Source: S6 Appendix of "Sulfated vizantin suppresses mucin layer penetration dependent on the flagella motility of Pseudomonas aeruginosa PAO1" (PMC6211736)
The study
The authors treat the bacterium P. aeruginosa with sulfated vizantin, a soluble derivative of the trehalose glycolipid vizantin, and test its effects on passage through an artificial mucin layer, growth, protease activity, swimming, the flagellum and the expression of flagella-related genes.

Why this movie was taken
It is the treated sample in a cell-tracking test of motility; companion movies show untreated PAO1 and a mutant lacking the flagellar filament gene fliC. Wild-type PAO1 was incubated with 100 µM sulfated vizantin for 3 h at 37°C, mixed with 0.5% agarose gel, loaded on a slide and filmed with an EVOS microscope and a 100× objective. The caption also says "or without", but its title specifies the presence of the compound. Single panel, transmitted light, no fluorescent marker described. The recording covers 20 s (605 frames, about 294 distinct); no clock or scale bar is visible in the frames supplied. The authors tracked cells and counted those moving faster than 1 µm/s, with about 30 cells per field. They note that cells may be trapped by the gel or attached to the glass.

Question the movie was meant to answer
How do individual bacteria move over 20 s after incubation with sulfated vizantin, and how many move faster than 1 µm/s?

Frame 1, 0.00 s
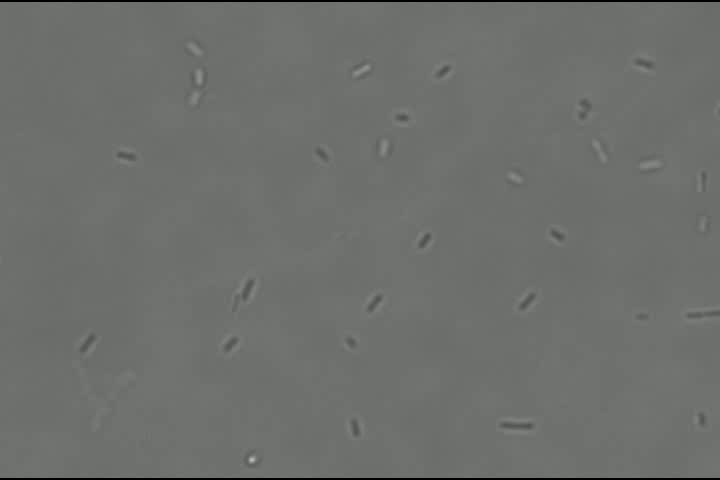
Each rod here is a single *Pseudomonas aeruginosa* cell, which normally swims with one flagellum at a pole. Ions flowing through membrane stators turn a rotary motor, and the motor spins a helical filament of FliC flagellin. From other work, wild-type cells swim at tens of µm/s in liquid and change course largely by reversing the motor. Their type IV pili can also drag them along surfaces, but usually at or below about 1 µm/s, so the 1 µm/s cutoff mainly selects flagellar swimmers. The experiment asks how many cells still swim after 3 h with sulfated vizantin. A cell could stop because its filament is lost or its motor fails, but also because agarose or glass holds it.

At the start, roughly 30 cells lie scattered, mostly singly and in unrelated orientations. They keep intact rod outlines, with no obvious lysis or large clumps, though shape alone does not prove they are energised. Some longer rods are probably undivided or newly divided pairs. Rods with reversed contrast probably sit at other focal depths, and short ones may be tilted. The filaments, about 20 nm thick, cannot be resolved, so flagellar state must be inferred from movement, which one frame cannot show.

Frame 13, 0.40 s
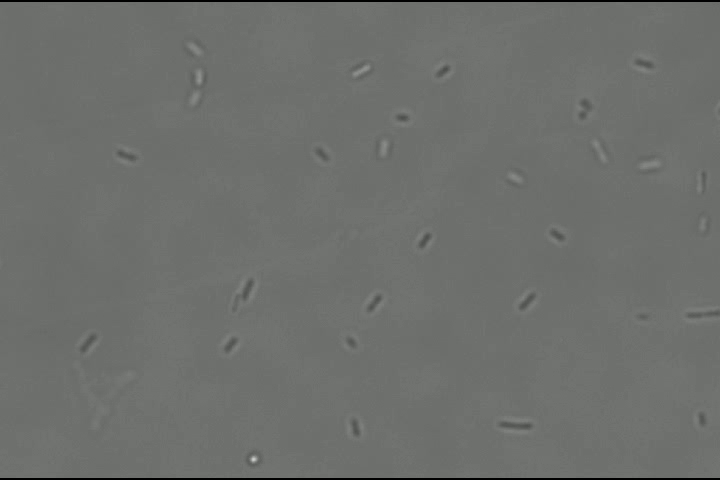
None of the tracked cells swims during these 0.4 s: each rod keeps its place, and most keep their heading. At the tens of µm/s typical of free wild-type swimmers, a cell would have crossed several body lengths, and no cell enters or leaves by such a run. Sustained drift at 1 µm/s would cover only about a fifth of a body length, so slower movers need a longer view.

The headings add a clue. A rod this small without a working flagellum, loose in watery medium, should still jostle and turn by Brownian motion. Most cells barely do, so agarose or glass contact probably holds them. Two are looser: an isolated rod at the left and a reversed-contrast rod in the upper middle already swing back and forth by up to about ten degrees. Thermal agitation is fast enough for that, but a spinning motor can also make a loosely held body wobble. The long, probably dividing rod tilts by a few degrees in one direction only. Weak propulsion and trapping therefore remain possible together, and this interval cannot assign the stillness to sulfated vizantin.

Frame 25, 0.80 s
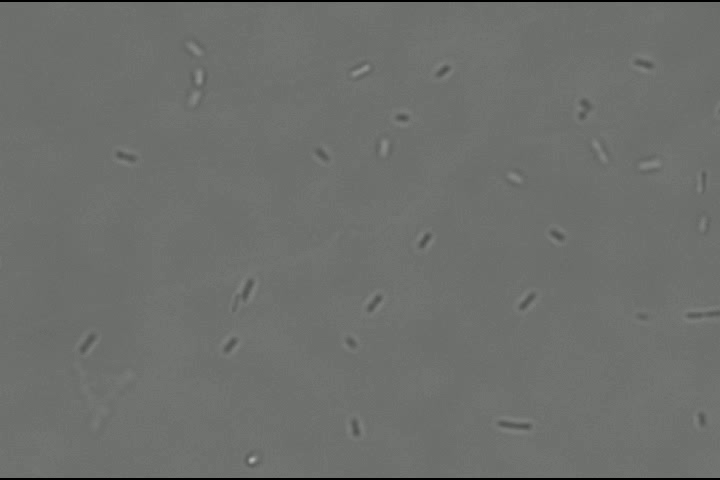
The treated cells still do not swim: no rod runs in or out of the field, and nearly every one ends this interval where it began. The joined or closely touching pairs keep their geometry too. Over 0.8 s in total, a free swimmer would have covered many body lengths, so fast flagellar runs are absent so far, although drift near 1 µm/s would still be hard to judge.

The isolated left-hand rod and the reversed-contrast rod in the upper middle keep rocking by several degrees and swinging back without travelling. They are therefore probably held loosely, perhaps at one point or in a small gel pocket. Thermal agitation could explain such small, reversible swings, and a weak or intermittent motor could too; neither rod makes the full rotation expected of a tethered, spinning flagellum. The long, probably dividing rod behaves differently, turning a couple of degrees further the same way and not returning. Most neighbours stay much steadier, so the cells probably differ in how firmly agarose or glass holds them. Their stillness alone cannot show whether their flagella are missing or stalled.

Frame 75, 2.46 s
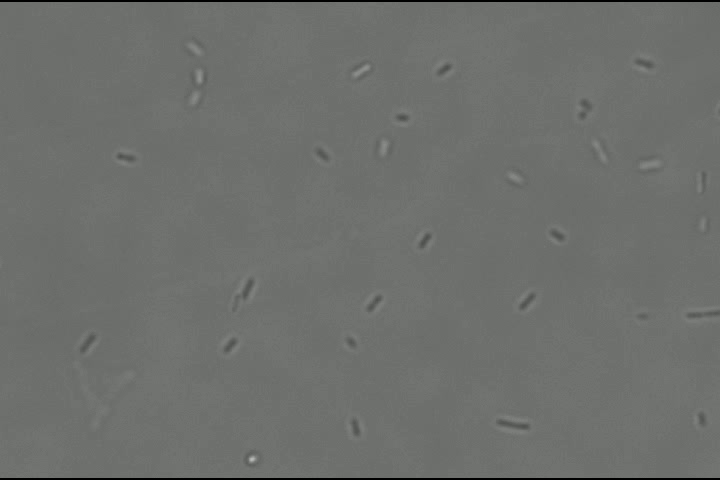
The treated cells still make no net progress, and the interval is now long enough to test slower movement too. A cell drifting steadily at 1 µm/s would move about 1.7 µm in this time, close to one body length if these rods are a typical 2 µm or so. The cells that can be followed shift by only a small fraction of that, so none shows sustained travel at the authors' cutoff here, whether by swimming or by pilus-driven movement.

Two kinds of small turn appear. The isolated left-hand rod and the reversed-contrast rod in the upper middle rock to and fro, reversing within about 0.1 s, as Brownian motion limited by gel or glass contact would produce, though weak motor torque remains possible. The long, probably dividing rod instead creeps one way, tilting by a few more degrees without swinging back, which suggests a slowly yielding hold rather than rocking in a pocket. Most neighbours, including the touching pairs, hold their positions and headings. Because even thermal wandering is so restricted, trapping probably contributes, and untreated cells in the same gel are needed to isolate the compound's effect.

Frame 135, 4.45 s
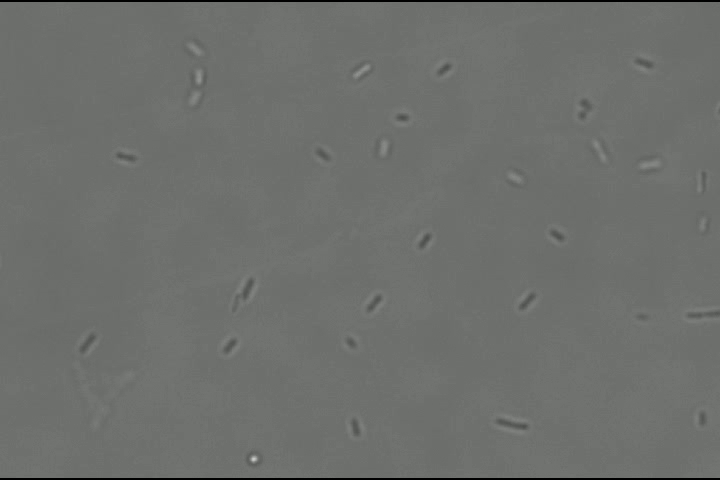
The treated cells remain in place, and the lack of travel now extends to 4.45 s. A cell drifting at 1 µm/s since the start would have gone roughly two body lengths, yet those that can be followed end within a small fraction of one.

Some holds nevertheless give way a little. A short rod near the right edge swings about eight degrees more upright within 0.2 s, near 3.8 s, and stays there. The long, probably dividing rod has by now turned about ten degrees and slid about 0.5 µm (for 2 µm neighbours), always the same way, at roughly 0.1 µm/s. Random thermal rocking would have reversed. A yielding attachment, local gel relaxation or slow pilus pulling could produce it; neighbours do not share it, so it is not bulk flow.

The remaining alternative for the others is waiting. In other work, swimming bacteria in porous gels alternate between being trapped and hopping between pores (PMC6502825). Pores average about 0.7 µm in 0.2% agar (PMC13188907), so those in 0.5% agarose are probably narrower than a cell, and some trapped cells could still have working flagella. A sudden escape would reveal them; none has occurred yet.

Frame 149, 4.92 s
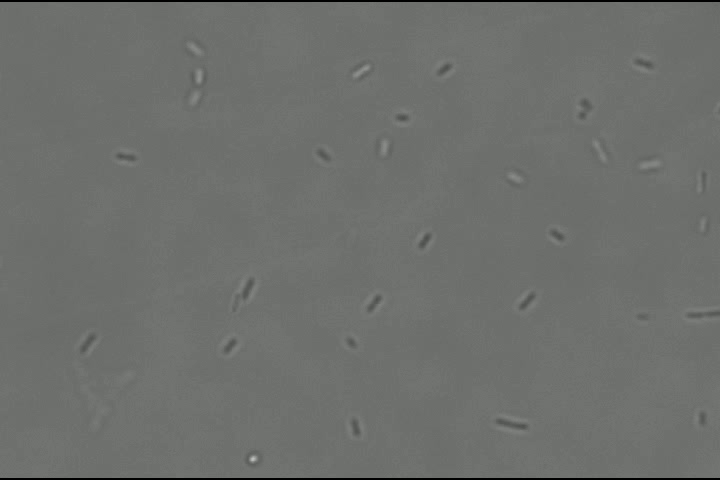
The treated cells still do not travel: over this half second, none swims, escapes from its place or enters the field. The isolated left-hand rod rocks by a few degrees and ends slightly flatter, without net displacement. This back-and-forth motion again fits thermal agitation in a loose hold better than a steadily turning motor, although weak torque is not excluded.

The cells also show no obvious movement in depth. Rods that appear bright and those that appear dark keep their contrast, so neither group is visibly swimming toward or away from the focal plane. If these groups do lie at different depths, the stillness is not confined to one layer of cells stuck to the glass, and the gel probably holds some of them. That still leaves open whether their flagella are missing, stalled or working against a trap.

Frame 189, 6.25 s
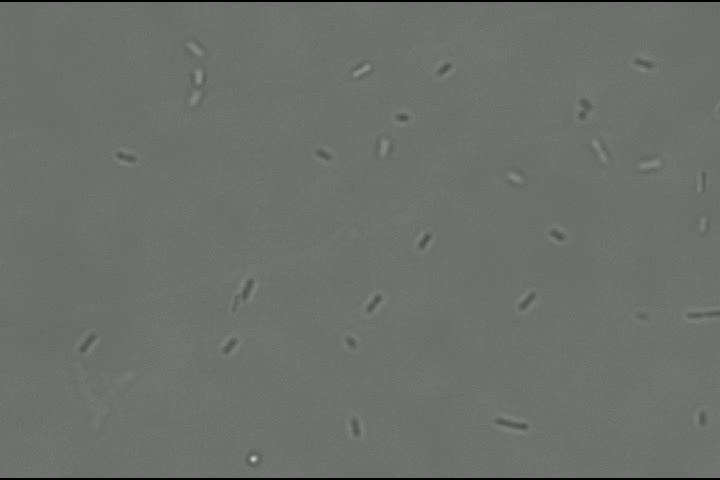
The treated cells still do not swim, but one slips into a new resting position. A short rod in the upper middle, steady until about 5.1 s, turns roughly ten degrees flatter within 0.15 s and then keeps its new heading, its centre almost fixed. Such a step and hold suggests that one contact with gel or glass gave way and another caught the cell; neither a free Brownian rod nor a steadily driven one would stop like this.

The isolated left-hand rod instead swings to and fro many times, by up to about ten degrees, while its centre hardly moves. Because these turns are not shared by neighbours, they reflect each cell's own confinement rather than flow or a shifting gel.

A free, unpropelled rod about 2 µm long in water should wander by tens of degrees in about a second through thermal rotation alone. Even the loosest cells followed here stay within a narrower range, so gel or glass probably restrains them. Their irregular rocking needs no motor, although it cannot exclude a weak one.

No cell has escaped by 6.25 s, when steady movement at 1 µm/s would have covered roughly three body lengths. Longer trapping therefore remains possible alongside lost propulsion.

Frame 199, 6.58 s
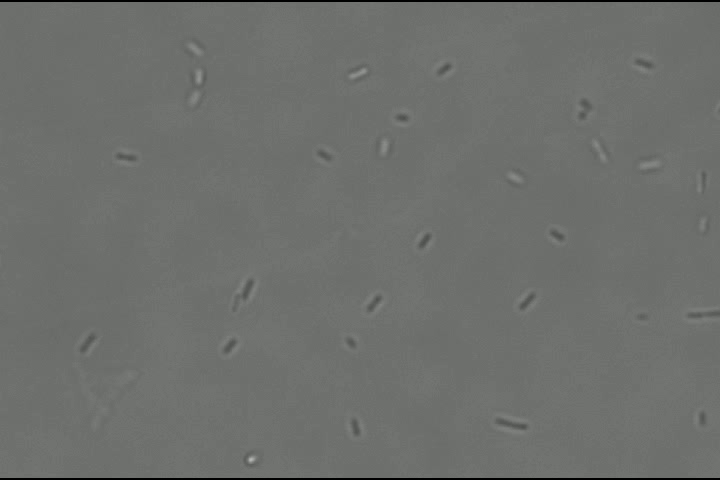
One treated cell now shifts position rather than only rocking. The reversed-contrast rod in the upper middle holds still at first, then within about 0.2 s slips by roughly a fifth of its length, mostly along its long axis, and turns several degrees flatter. If it is about 2 µm long, that is around 0.4 µm, briefly near 2 µm/s. This is no proof of swimming: thermal diffusion alone can move a free rod this far in that time, most easily lengthwise. It could also be a weak motor push or the start of an escape; continued travel in one direction would favour propulsion.

The isolated left-hand rod swings back flatter about a nearly fixed centre, while the small round body near the lower edge shifts slightly and looks less symmetrical, perhaps an upright cell tipping. The remaining cells stay put, so flow or gel drift is unlikely. Some cells evidently have more freedom than others, so trapping is not uniform.

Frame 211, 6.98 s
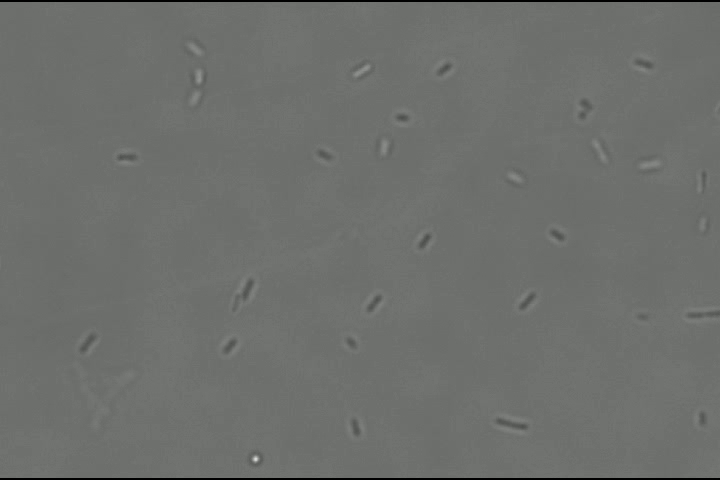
The rod that slipped earlier does not go on to swim. The reversed-contrast cell in the upper middle turns several degrees steeper again, undoing its earlier turn, and shifts by roughly a fifth of its length, mostly along its axis. Nearly all of this happens within about 0.2 s, and the cell then stays nearly still. That weakens the idea of an escape and fits a loosely confined cell pushed about by thermal motion, though a brief motor pulse or reversal remains possible. Such a step can momentarily exceed 1 µm/s without sustained travel, so the averaging time matters when cells are counted as motile.

The small round body shifts slightly and becomes symmetrical again, consistent with an upright cell tipping back. The isolated left-hand rod rocks by a few degrees between successive moments, which thermal agitation can readily produce. The other cells hold their places, so this freedom remains local to each cell.

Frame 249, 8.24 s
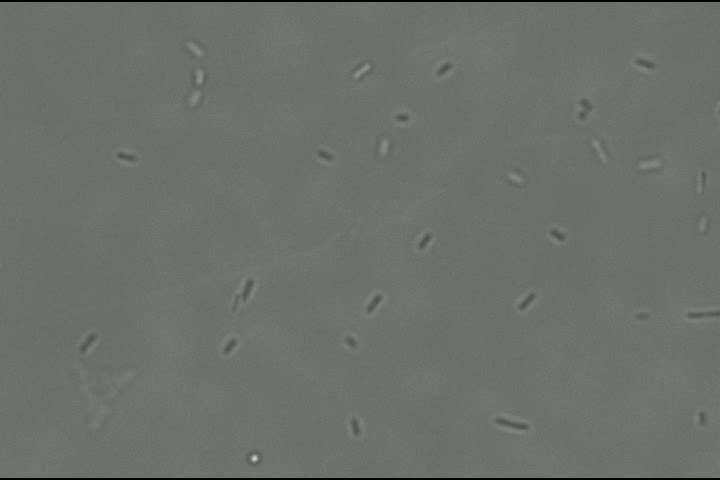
The treated cells still reorient without going anywhere. The reversed-contrast rod in the upper middle stays near one heading until about 7.5 s, then flips to and fro by roughly ten degrees, sometimes within a tenth of a second, and ends this interval at its steeper heading, while its centre barely moves. It turns without a clear slip along its axis, so its earlier shift has not become a run. Thermal rotation could easily produce such swings. Their narrow range suggests a rod pivoting between the walls of a gel pocket or about a contact point.

The isolated left-hand rod tilts and flattens repeatedly, ending several degrees steeper. Its changing direction does not resemble steady motor rotation, although *P. aeruginosa* motors can reverse, so weak torque remains possible.

By 8.24 s, travel at 1 µm/s would have covered about four body lengths. No cell that can be followed has done so, but prolonged trapping could still hide working flagella.

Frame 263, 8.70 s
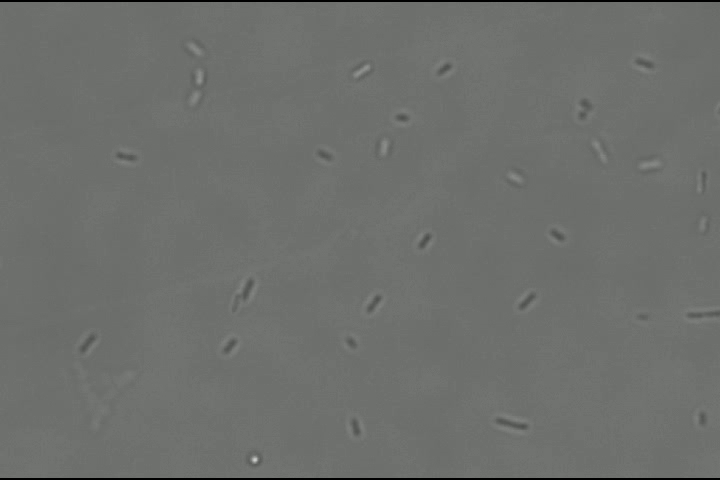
The treated cells still rock without travelling, and the loosest one goes back over headings it has held before. The reversed-contrast rod in the upper middle turns flatter by about ten degrees within about 0.1 s, stays there for some 0.2 s, then swings about halfway back by 8.64 s, its centre almost fixed. Returning to similar headings supports confinement in a small pocket or at a contact point, though its headings spread over the whole range between and do not establish distinct resting positions. Thermal agitation is enough to explain the swings, but weak, reversing motor torque is not excluded.

The isolated left-hand rod flattens, tilts back and flattens again, ending several degrees flatter, independently of the other rod. The touching pair below it and the other cells that can be followed keep their places, with no run or escape. This adds to the evidence against sustained travel, but still does not separate lost propulsion from trapping.

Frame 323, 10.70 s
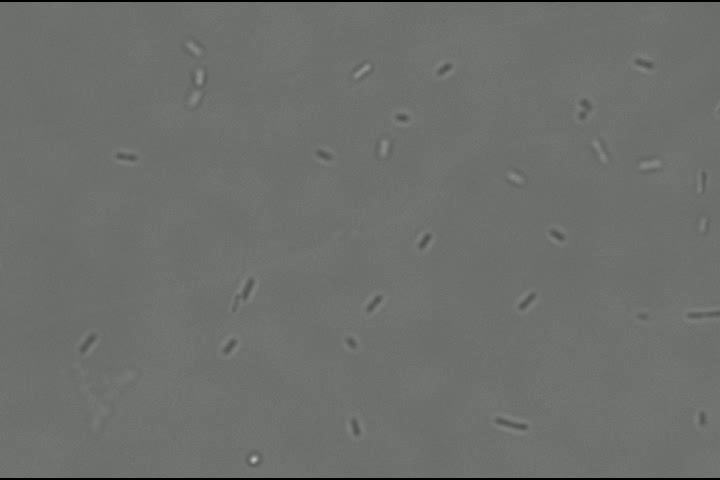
The loosest treated cell makes its longest foray so far, and comes back. Between about 9.4 and 9.6 s the reversed-contrast rod in the upper middle slides over a third of its length, mostly along its axis, then returns to its place within about 0.1 s. If it is about 2 µm long, that is some 0.7 µm at a momentary several µm/s. It goes the same way as its shorter slip at 6.6 s, so its pocket is probably open on that side. Thermal diffusion typically moves a free rod about 0.3 µm in this time, so a rare kick is possible; a short flagellar push followed by a reversal fits too. The foray leaves no net travel.

The lowest rod on the left flattens gradually by roughly ten degrees until about 9.3 s, then snaps most of the way back within 0.1 s, as if a hold had yielded and recovered. The touching pair and the single cells around it hold their places and headings.

A flagellum-less rod free in water would typically diffuse a few micrometres in the 10 s so far. Here displacement does not build up even in the rocking cells, so agarose or glass must limit them. Motor loss alone would not produce this, and confinement does not show that the motors work.

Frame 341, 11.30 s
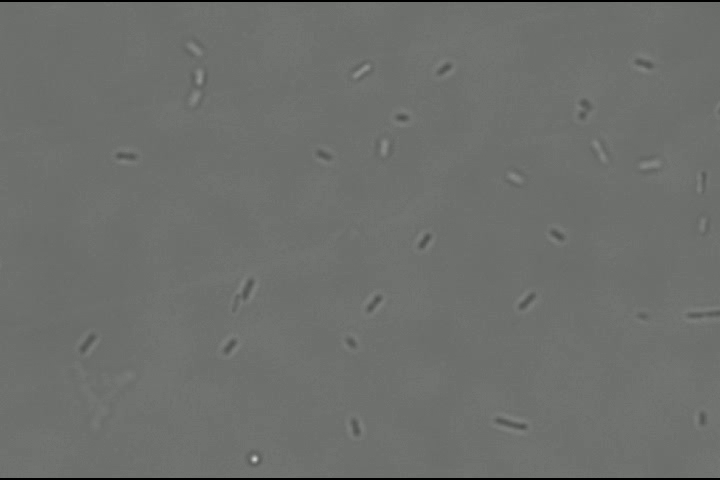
The treated cells still do not swim: over this 0.6 s, no rod that can be followed leaves its place, and the touching pair and the single cells around it keep their positions and headings. The reversed-contrast rod in the upper middle flattens by several degrees and then recovers, while the isolated left-hand rod keeps rocking and ends slightly flatter. Both movements fit thermal rocking in a loose hold, without excluding weak motor torque.

The gaps between the cells stay empty of movement as well. A very faint streak across the middle keeps its place and belongs to the background rather than to a cell, and no blurred, out-of-focus cell drifts through. Swimmers just above or below the focal plane would show as moving blurs, so their absence extends the lack of travel somewhat beyond the sharpest cells, although cells far from the focal plane could still be missed.

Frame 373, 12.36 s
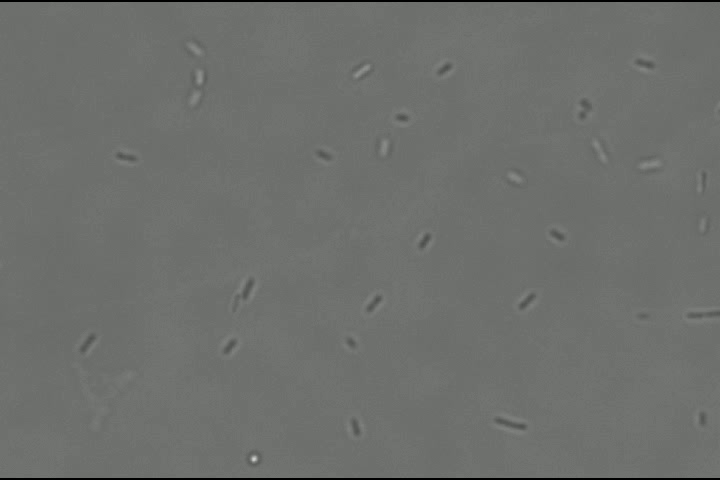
The treated cells remain held in place: over this further 1.1 s, long enough for a cell moving at 1 µm/s to cover about half a body length, none that can be followed travels. The touching pair keeps both its contact and its angle, and the single cells around it hold their headings. Since cells this small should be continually jostled by water, agarose or glass probably holds them firmly.

The isolated left-hand rod is again among the freest. It swings both ways by up to about ten degrees throughout, often reversing within a tenth of a second, and ends somewhat steeper with its centre nearly fixed. Across the movie it has never completed a rotation, which fits thermal rocking about a loose hold better than steady motor torque, though a weak, reversing motor is not excluded.

No cell has escaped by 12.36 s, but that does not rule out temporary trapping: in other work a *P. aeruginosa* cell in soft agar stayed trapped for about 30 s and then ran on (PMC13188907). Trapped swimmers and cells without propulsion therefore remain indistinguishable here.

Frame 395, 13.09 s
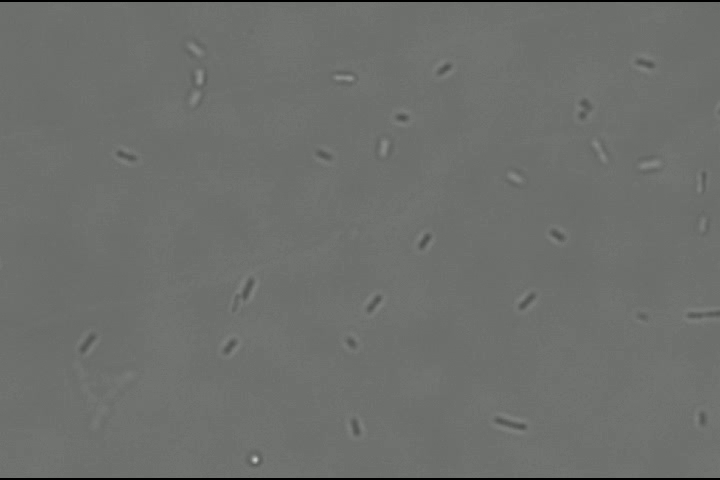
One treated cell has just broken from its confined place. The reversed-contrast rod in the upper middle rocks little until 12.96 s, then by 13.09 s has moved nearly one body length and swung about 30° to a flatter heading. If it is about 2 µm long, that is over 10 µm/s, and the displacement is several times what thermal diffusion typically gives in 0.13 s. It leaves in the same direction as its two earlier slips, and its path lies between its old and new headings, as expected if the rod moves lengthwise while turning. A flagellar burst through the open side of a gel pocket, after shorter failed attempts, is therefore plausible. Sudden release of a stretched pilus or gel attachment could also fling and turn it; continued travel would favour the flagellum.

A cell can thus stay confined for 13 s and then jump, so the stillness of the others does not by itself show lost propulsion. The isolated left-hand rod only rocks, ending several degrees steeper, and the other cells stay put, so neither flow nor gel drift carried this one.

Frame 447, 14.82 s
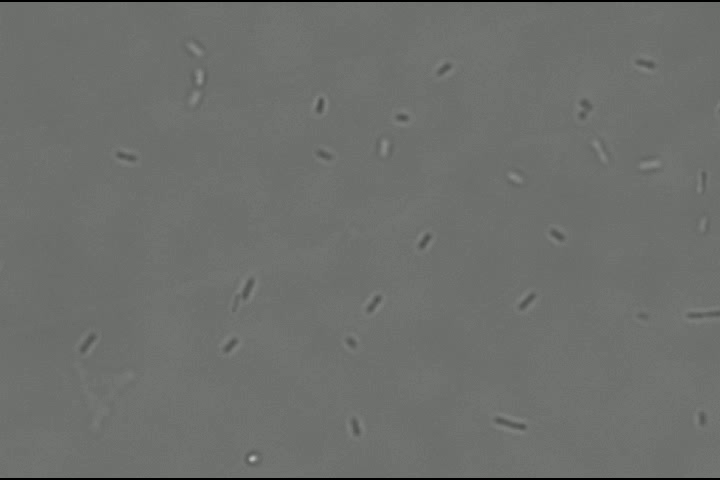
The escaped cell keeps travelling, then stops. It curves through about two more body lengths by roughly 13.8 s while its heading swings through a large angle, and then stays in place to 14.82 s. If it is about 2 µm long, it averages 5 to 6 µm/s over this part, about four times farther than free diffusion would typically carry it.

It shortens to a small spot between 13.3 and 13.6 s and reverses contrast from its leading end backward, so it probably tips end-on and passes through the focal plane leading pole first. Travel along its own axis in depth is what a polar flagellum would drive, and the true path is longer than it appears. At this scale water stops a flung cell almost at once, so a single pilus or gel release explains over 0.7 s of travel poorly. A still-working flagellum now seems likelier. The halt fits renewed trapping or attachment to glass, since its contrast now matches many neighbours.

The isolated left-hand rod only rocks, and a short rod in the lower left turns about five degrees flatter near 14.8 s and keeps that heading; no other cell travels. At least one treated cell therefore exceeds 1 µm/s, but only in a brief hop.

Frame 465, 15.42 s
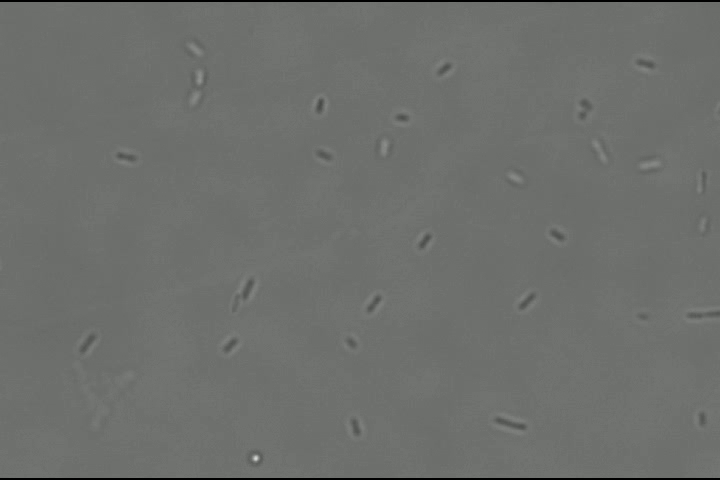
The cell that hopped earlier stays halted, so its escape has not turned into sustained swimming. It holds its place in the upper middle during this 0.6 s, although its earlier pace of 5 to 6 µm/s would have carried it more than one and a half body lengths. The pause now lasts about 1.6 s. The cell is not rigidly stuck: it rocks by several degrees about a nearly fixed centre, much as it did before the hop. A free rod would also drift noticeably in that time, so gel or glass probably holds it again at one point or in a new pocket. Thermal agitation is enough for the rocking, and the halt does not reveal whether its motor is off or pushing without effect.

The isolated left-hand rod flattens by a few degrees and partly tilts back, still consistent with thermal rocking. The small round body shifts slightly and again looks symmetrical, as an upright cell tipping back might. The other cells hold their places, so the hop remains the only clear travel seen so far.

